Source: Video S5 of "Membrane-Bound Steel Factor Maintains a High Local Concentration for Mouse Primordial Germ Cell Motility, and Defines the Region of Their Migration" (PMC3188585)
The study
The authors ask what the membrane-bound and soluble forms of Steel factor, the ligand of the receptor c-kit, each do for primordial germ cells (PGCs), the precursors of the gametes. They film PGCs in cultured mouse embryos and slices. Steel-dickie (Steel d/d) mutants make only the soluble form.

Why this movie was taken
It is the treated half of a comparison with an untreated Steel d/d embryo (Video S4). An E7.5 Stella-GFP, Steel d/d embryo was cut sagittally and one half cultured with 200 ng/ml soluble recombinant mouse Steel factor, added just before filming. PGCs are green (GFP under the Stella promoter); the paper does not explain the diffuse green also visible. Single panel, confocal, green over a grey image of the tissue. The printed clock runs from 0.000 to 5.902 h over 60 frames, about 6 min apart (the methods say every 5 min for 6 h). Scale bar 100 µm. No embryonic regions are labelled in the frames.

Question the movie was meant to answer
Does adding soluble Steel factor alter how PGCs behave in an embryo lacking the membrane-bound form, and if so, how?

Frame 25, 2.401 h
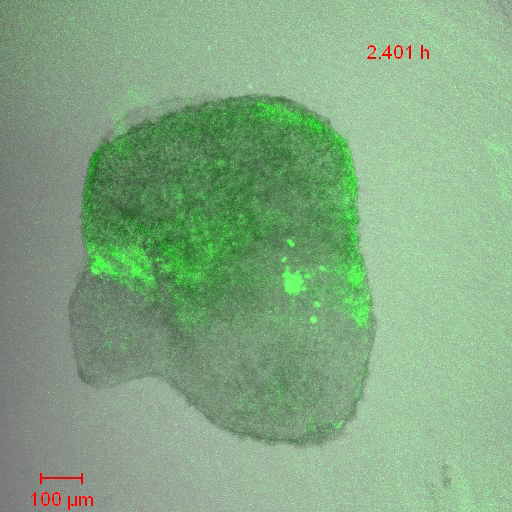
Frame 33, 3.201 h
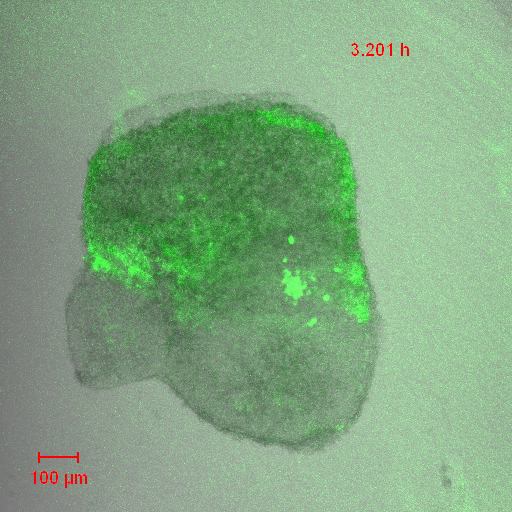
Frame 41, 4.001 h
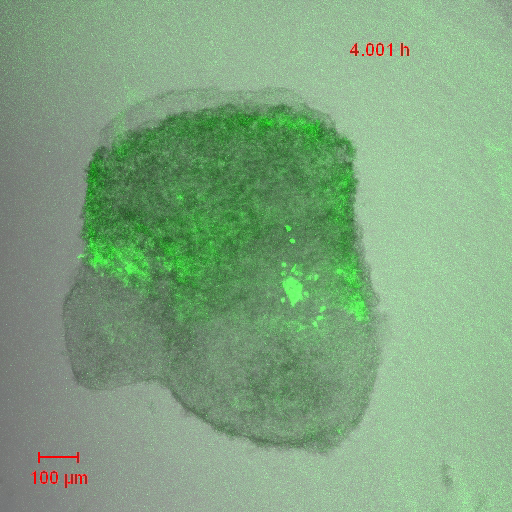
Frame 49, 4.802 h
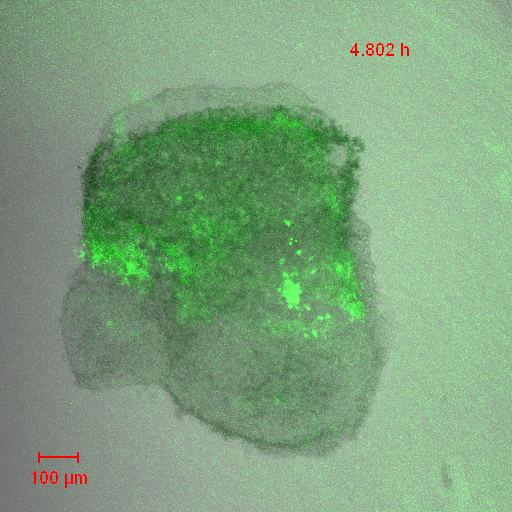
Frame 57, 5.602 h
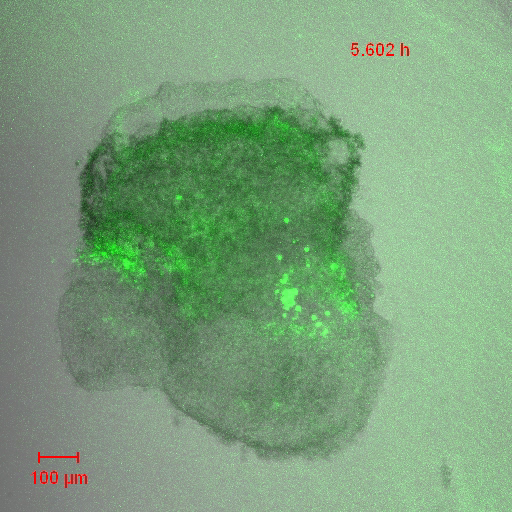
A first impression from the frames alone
One PGC appears to reach the fluorescent outer tissue and then stay there. Frames: the farthest flank body hardly moves until about 2.8 h, crosses to the margin signal by about 3.2 h, and a bright body then remains at nearly that place to the end, shifting inward with the tissue by only about 10-20 µm. The notes do not follow it after arrival. Most of the crossing falls between about 2.8 and 3.2 h, so peak speed may exceed the average given in the notes. Established knowledge: PGCs normally enter endoderm that forms the hindgut. Inference: the cell may have been captured by an adhesive layer, so soluble factor may allow arrival even without membrane-bound ligand. The layer is unidentified and its own speckle could be mistaken for the PGC.

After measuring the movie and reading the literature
Germ cell stops short of glowing outer tissue
In one mutant mouse embryo given soluble Steel factor, one germ cell crawled sideways out of the clump and stopped about 20 µm short of the brightest outer tissue, which then closed in around it; the source paper already draws this path.

Added soluble Steel factor is accompanied by germ cells leaving the clump in this Steel-dickie embryo. One takes an unusual path, sideways towards the fluorescent rim rather than down into the posterior embryo. The first reader proposed that it reached the rim and was captured. No movie here can identify the rim, the cell's depth or its adhesion, so the cause of its stop is untested, and everything below rests on 1 cell in 1 treated movie.

The cell is real. It can be followed from frame 13 to 60, and nothing bright was waiting where it stopped. Net speed falls from 45 µm/h in frames 25-33 to 6 µm/h in frames 33-47. The timing given was too sharp: it had covered 45 µm between 1.2 and 2.8 h, and the 2.8-3.2 h leg added 20 µm at 50 µm/h.

The key measurement is the distance to the layer. At the stop the cell lay 23 µm short of the layer's inner half-maximum and 48 µm from its peak. The layer's inner border held until about frame 37, then moved in, meeting the cell at about frame 47. Much of the 'arrival' is the tissue closing on a cell already stopped. Weak green around the stopping place leaves room for contact with a dim inner part.

Is stopping special to the edge? Over five movies, 6 of 31 near-edge windows of 1.4 h were pauses, against 20 of 110 farther away; of 10 tracks with a fast run, 5 then stopped, 3 of them more than 80 µm from the edge. Evidence the other way: in S1 alone pauses lean to the edge (3 of 21 against 0 of 13), S5 has only 2 near-edge windows, and a neighbouring cell kept moving at 38 µm/h while this one stood still. So a local stop is not excluded, but the counts do not favour it.

The paper plots the path. In Fig. 4C a green track leaves the clump, tangles and comes back slightly, matching mine in length and shape. It ends on the side labelled extraembryonic, so entry there would not be hindgut entry. The text explains misdirected distal cells as out of range of cues and, read in full, says nothing of the stop or the rim.

Best reading: an off-axis motile PGC paused and the rim moved over it (about 55%); a barrier (about 20%) or capture (about 20%) remain possible. Depth-resolved tracking of many cells with an endoderm reporter would decide. Interest is low.

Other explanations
R1. Capture by contact with an adhesive or endodermal layer (first reader), about 20%. For: it halts near the layer and remains; S1 pauses lean this way (3 of 21 near, 0 of 13 far). Against: 23 µm short of the layer's inner half-maximum at the stop, overlap only after the rim moves in; pooled pauses are not enriched near the edge (6/31 against 20/110); its track ends on the authors' extraembryonic side, so it would not be hindgut endoderm. A dim inner layer or a protrusion could still touch it.
R2. A physical barrier or crowding stops the cell without adhesion, about 20%. For: it stops near a fluorescence gradient while another PGC keeps moving. Against: nothing decisive; not testable in these movies.
R3. Speckle mistaken for the PGC, or an identity swap, about 2%. Against: unbroken track from frame 13, no earlier spot at the site. Before frame 12 the tracker sits on the clump edge, so its origin is less certain.
R4. Dying, or lost from focus, about 3%. Against: contrast rises to the last frame; brightness does not prove health.
R5. Drift or splice, under 1%. Against: neighbours move differently over the same frames; no jump in frame differences at frames 25-47.

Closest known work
Nearest: PMC3188585 (opened; the source paper) - Fig. 4C appears to plot this very cell, and the text reports rescued motility and misdirected distal PGCs. Left as new: only that the cell stops before the rim overlaps it, and that the rim moves in afterwards, in 1 cell.
PMC6403387 (opened by passages): PGCs move from the base of the allantois into overlying endoderm by E8.5. Same: endoderm entry as the normal step. Differs: no Steel factor, no single-cell arrest in the passages read.
PMC10508693 (opened by passages): gastruloid PGC-like cells associate with endoderm, shared E-cadherin/EpCAM suggested; some displacement is passive with tissue shape; cites Hara 2009, PGCs stalled at the hindgut entrance in Sox17 nulls. Same: adhesion idea, passive displacement. Differs: model system.
PMC4754038 (opened by passages): review; nothing on this event there.
PMC6450669 and PMC12967139 (abstract openings only, not opened): extraembryonic mesoderm with little net displacement; zebrafish PGCs losing motility at target.

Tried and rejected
Tracking back before frame 12 slips onto the clump edge, so the start is uncertain. A local margin drift measurement failed with an error; whole-box drift, about -7 px in x over the movie, is not local. Two hand-seeded tracks (lower, pair) merged with the second cell late; I do not use them beyond that. The first pause rate (S5 15%, S1 21%, S2 18%, S4 30%) used overlapping windows, so it was replaced by the non-overlapping near/far census. That census has few near-edge windows in S5 (2), S2 (0) and S4 (0), so near-edge evidence comes mostly from S1, where rim speckle is hard to separate; its run threshold (28 µm in 0.8 h) was chosen after seeing this cell. Six literature searches gave no report of a PGC arrested at this margin; the search covers titles and abstracts only.

